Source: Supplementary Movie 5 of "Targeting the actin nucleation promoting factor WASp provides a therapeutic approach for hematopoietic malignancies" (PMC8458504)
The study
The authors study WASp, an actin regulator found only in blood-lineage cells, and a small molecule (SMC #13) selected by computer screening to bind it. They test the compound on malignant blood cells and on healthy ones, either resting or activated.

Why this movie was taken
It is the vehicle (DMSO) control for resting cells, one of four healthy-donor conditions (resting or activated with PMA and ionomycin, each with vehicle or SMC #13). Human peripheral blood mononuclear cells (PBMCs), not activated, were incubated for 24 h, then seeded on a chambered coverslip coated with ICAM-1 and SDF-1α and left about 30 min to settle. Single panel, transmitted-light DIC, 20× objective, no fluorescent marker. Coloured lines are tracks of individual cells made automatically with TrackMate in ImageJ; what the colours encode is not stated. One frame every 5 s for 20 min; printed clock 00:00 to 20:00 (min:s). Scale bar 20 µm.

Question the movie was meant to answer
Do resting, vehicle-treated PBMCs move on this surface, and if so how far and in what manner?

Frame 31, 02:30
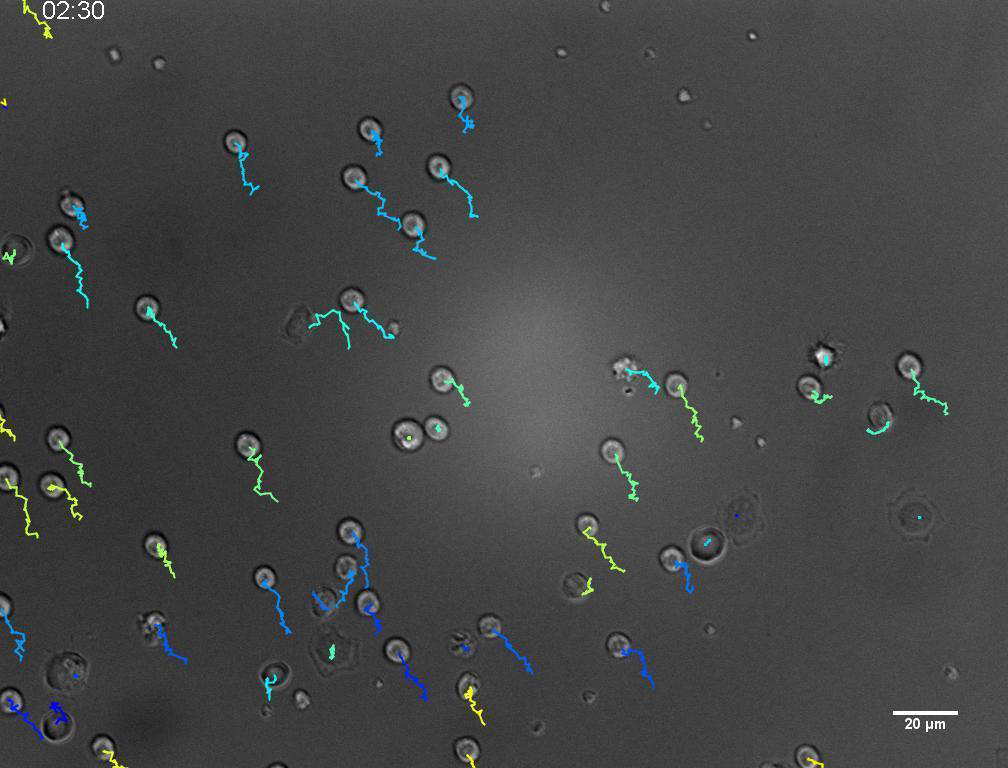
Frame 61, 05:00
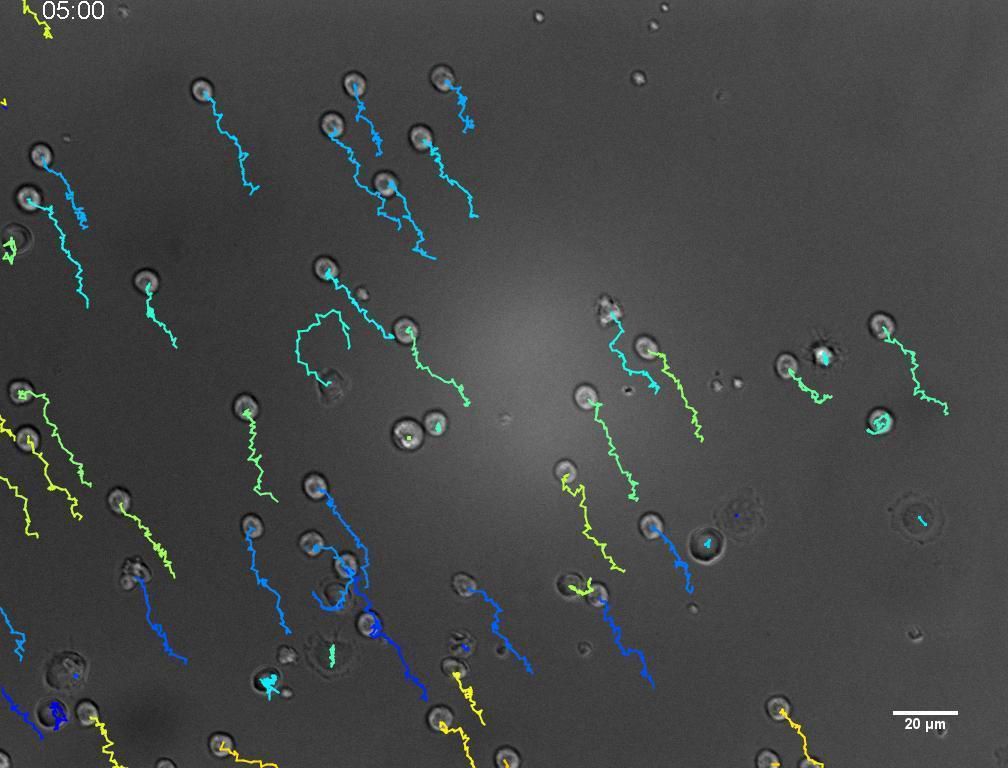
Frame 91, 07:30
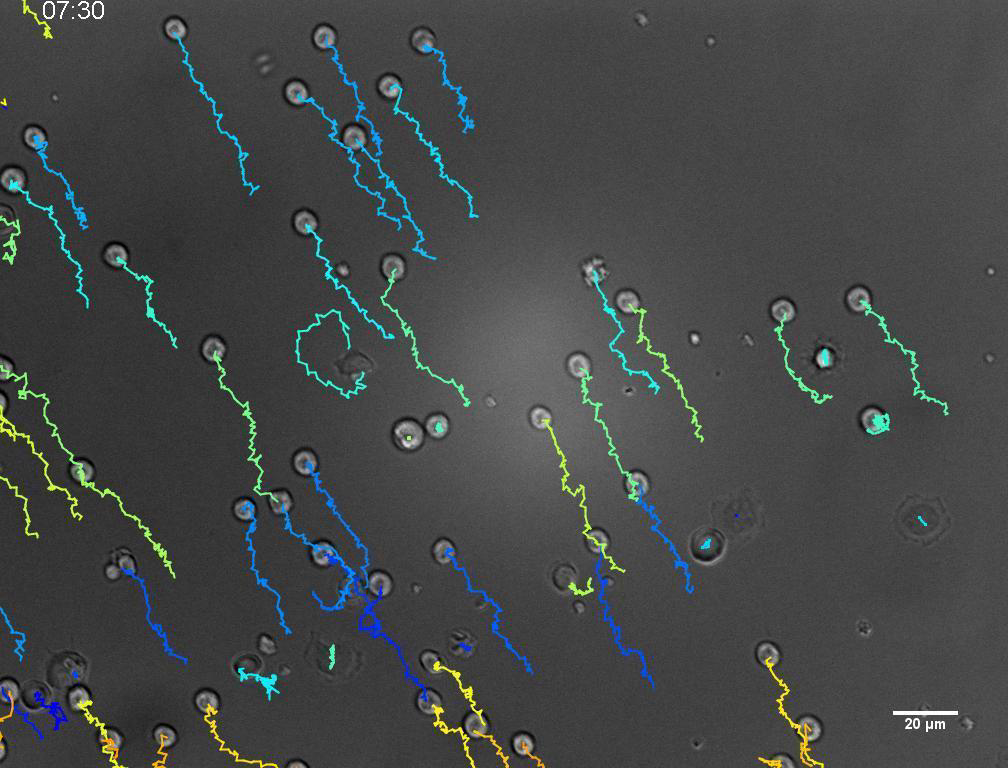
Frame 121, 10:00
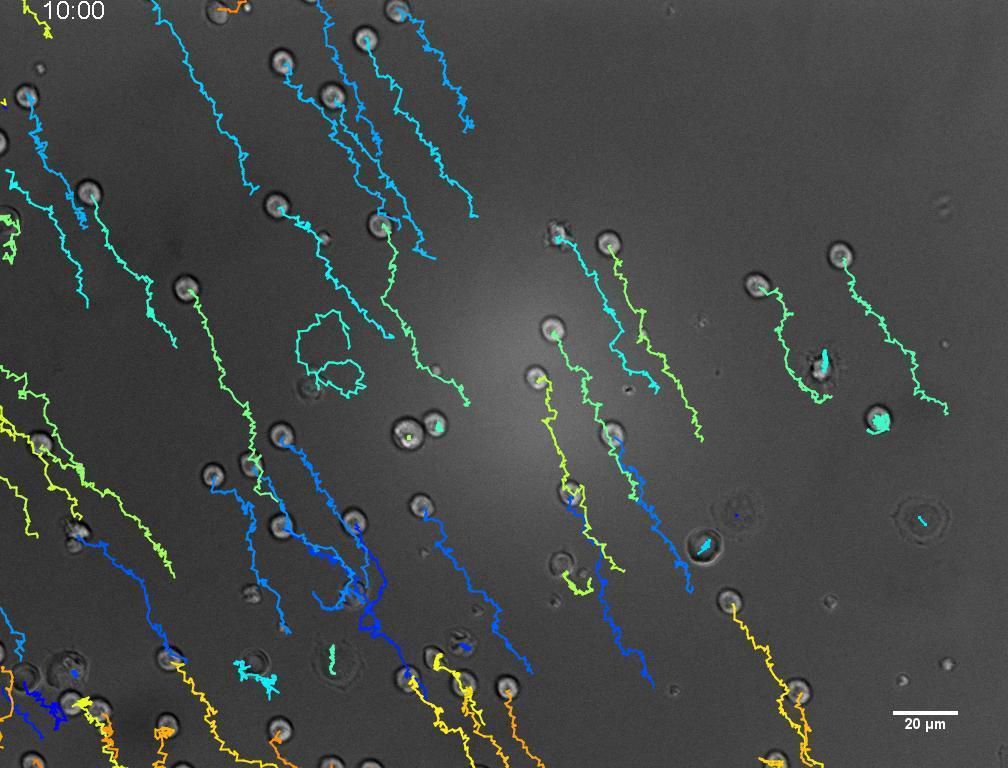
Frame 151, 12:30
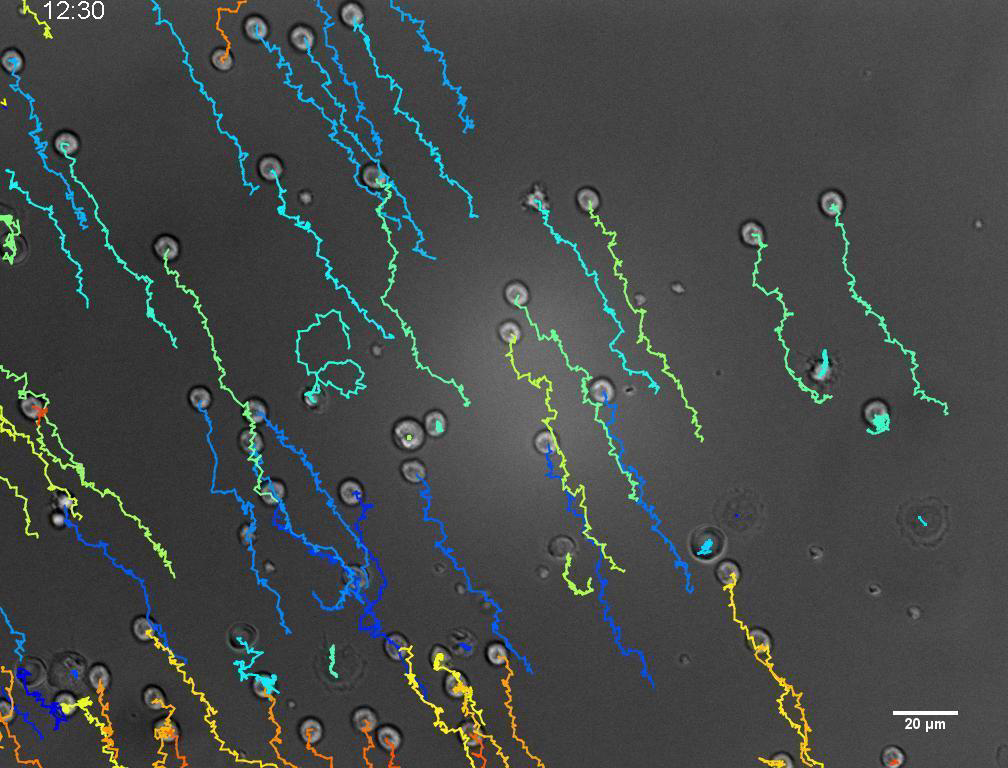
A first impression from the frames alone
A resting crawler makes three successive loops, apparently all with the same handedness. The track is a three-lobed clover. Read from the contact sheets, each lobe turns counter-clockwise as displayed. The first goes left, upstream, then back right. The second goes right, downstream, then left. The third, about 13:00-16:30, goes left, upstream, then right and back over the start. Three loops with one turning sense is more structure than 'poorly directed'. Neutrophil-like cells have been reported to show an intrinsic left-right bias; whether a resting PBMC does is not known to me. Intrinsic chirality or a steadily off-centre protrusion could cause it, but one cell and three loops could be chance. Drift should add a translation, not a closed rotation.

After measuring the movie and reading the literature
One resting white blood cell keeps turning left
In a control movie of resting human blood cells, one flattened cell crawled in about three anticlockwise turns over 20 minutes within a patch about 30 micrometres wide; three other looping cells measured in companion movies gave one strong, one weaker and one mixed result.

What could not be tested comes first. Whether these cells share a left-handed bias needs an unbiased count of all crawlers; I tried, and the automatic tracker lost flat cells. The mechanism needs labels and perturbation, which the movie lacks. Image orientation is not stated.

What is seen concerns one cell. Most cells in this resting, vehicle-treated field are round and slide together up and left. One is flat, changes shape, has a bright rear, and circles in place. I followed its body, not just the drawn line. Eye readings and a centroid tied to them give +1259 and +1294 degrees of counter-clockwise turning in 20 minutes, with 36 to 110 degrees the other way. Coarser sampling gives 854 to 1275 degrees. The first reader's three same-handed lobes are real, and a fourth arc was under way at the end. The cell crawls about 152 um yet ends about 8.5 um from its start.

Neither drift nor tracking explains this: 55 straight tracks of round cells in the same movie turn by a mean of +1.7 degrees. In Movie 7 the drifters lean slightly counter-clockwise (mean +12.7 degrees), far too little to matter.

Does it repeat? One cell in the activated vehicle movie turns +696 to +990 degrees. In the resting, drug-treated movie one crawler gives +279 to +425 degrees and another -241 to +200; the automatic tracker gave -20 and -75 for these two. So 3 of 4 hand-measured crawlers are net counter-clockwise, no more than chance easily gives, and they were picked because they loop. In Movie 8, tortuous tracks split 5 to 4 and all moving tracks 10 to 16 the other way. A lymphoma cell turns right, then left.

The safest reading is turning that persists to one side within this cell for minutes, as an off-centre front would give (inferred). For this track a sign-flip test gives p below about 0.004 if turns are nearly independent, but 0.016 to 0.065 if turn direction persists, before allowing for selection. A chance run remains a serious rival, and a shared bias is only possible.

The paper reports displacement; text searches, Fig 4 and supplements show no looping or handedness. The nearest paper opened, PMC6527183, concerns endothelial chirality. The leukocyte lead, Xu et al. 2007, could not be opened. What is left as new is a description of one cell, worth a blind count over the authors' other fields.

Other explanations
1) Shared left-handed bias (intrinsic chirality). The test it needs, an unbiased count of all crawlers, was tried and failed because the automatic tracker loses flat cells. FOR: 3 of 4 crawlers measured by hand are net CCW. AGAINST: 3 or more of 4 sharing a sign has probability 0.625 by chance; the fourth has no settled sign; cells were picked for looping; Movie 8 tortuous tracks split 5 to 4, and all its 26 moving tracks are 10 CCW, 16 CW, mean -49 deg; sign-flip p for Movie 7 runs from 0.00015 to 0.245 and for Movie 6 blue from 0.039 to 1.0. About 0.12.
2) Chance run of left turns in an unbiased crawler. FOR: p 0.016-0.065 with persistence over 4 vertices, before correcting for selection. AGAINST: very few right turns. About 0.2.
3) Tracking or drift artefact. AGAINST: the cell is seen going round; round-cell tracks in this movie turn by +1.7 deg on average. Caveat: in Movie 7 the round drifters lean slightly CCW, mean +12.7 deg, SD 48.6, 65 tracks (all moving tracks 44 CCW, 22 CW), far too small to make 700-990 deg. Under 0.02.
4) Flow returning the cell downstream. AGAINST: a well-spread cell nearby moves little and a push sets no handedness. Under 0.05.
5) Mirrored image: would swap left and right, not remove the loops; orientation not stated.

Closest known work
Nearest paper opened: PMC6527183 (keyword passages only), a study of endothelial cell chirality from centroid versus the nucleus-centrosome axis. Same: single-cell left-right bias. Differs: endothelial cells on micropatterns, organelle position rather than path, no leukocytes. It cites Xu et al. 2007, PMC1890488, 'Polarity reveals intrinsic cell chirality', which I tried to open but is not in the open collection; from memory it reports leftward polarity in differentiated HL-60 cells. That is a lead, not a test. Not opened, abstract openings only: PMC10942803 (myoblast chirality on rings) and PMC13710842 (clockwise collective spirals in Dictyostelium); PMC8666840 and PMC6799977 (migration-mode switching). Left as new: only a single-cell description, one primary blood cell turning one way for 20 min. Six searches found no such report, though search matches titles and abstracts only.

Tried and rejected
Unconstrained centroid and overlay-tip tracking were not used for the headline: the first lost the cell after frame 190, the second had 73 missing frames. Two scripts failed (a check import error; a check returned nothing, probably timed out). Automatic tracking of all cells worked for round drifters but not for flat cells: it missed the Movie 7 looper and gave -75 deg (lime) and -20 deg (blue) for the two Movie 6 crawlers, the blue value contradicting the hand-anchored +279 to +425 deg; an unbiased handedness count therefore failed. Other flat cells of the main movie were not scored. A suspected looper at the right of the main movie rounded up and stayed put. My earlier statement that Movie 6 blue completes at least one turn, and that three of three signed cells agree, was too strong and is withdrawn.

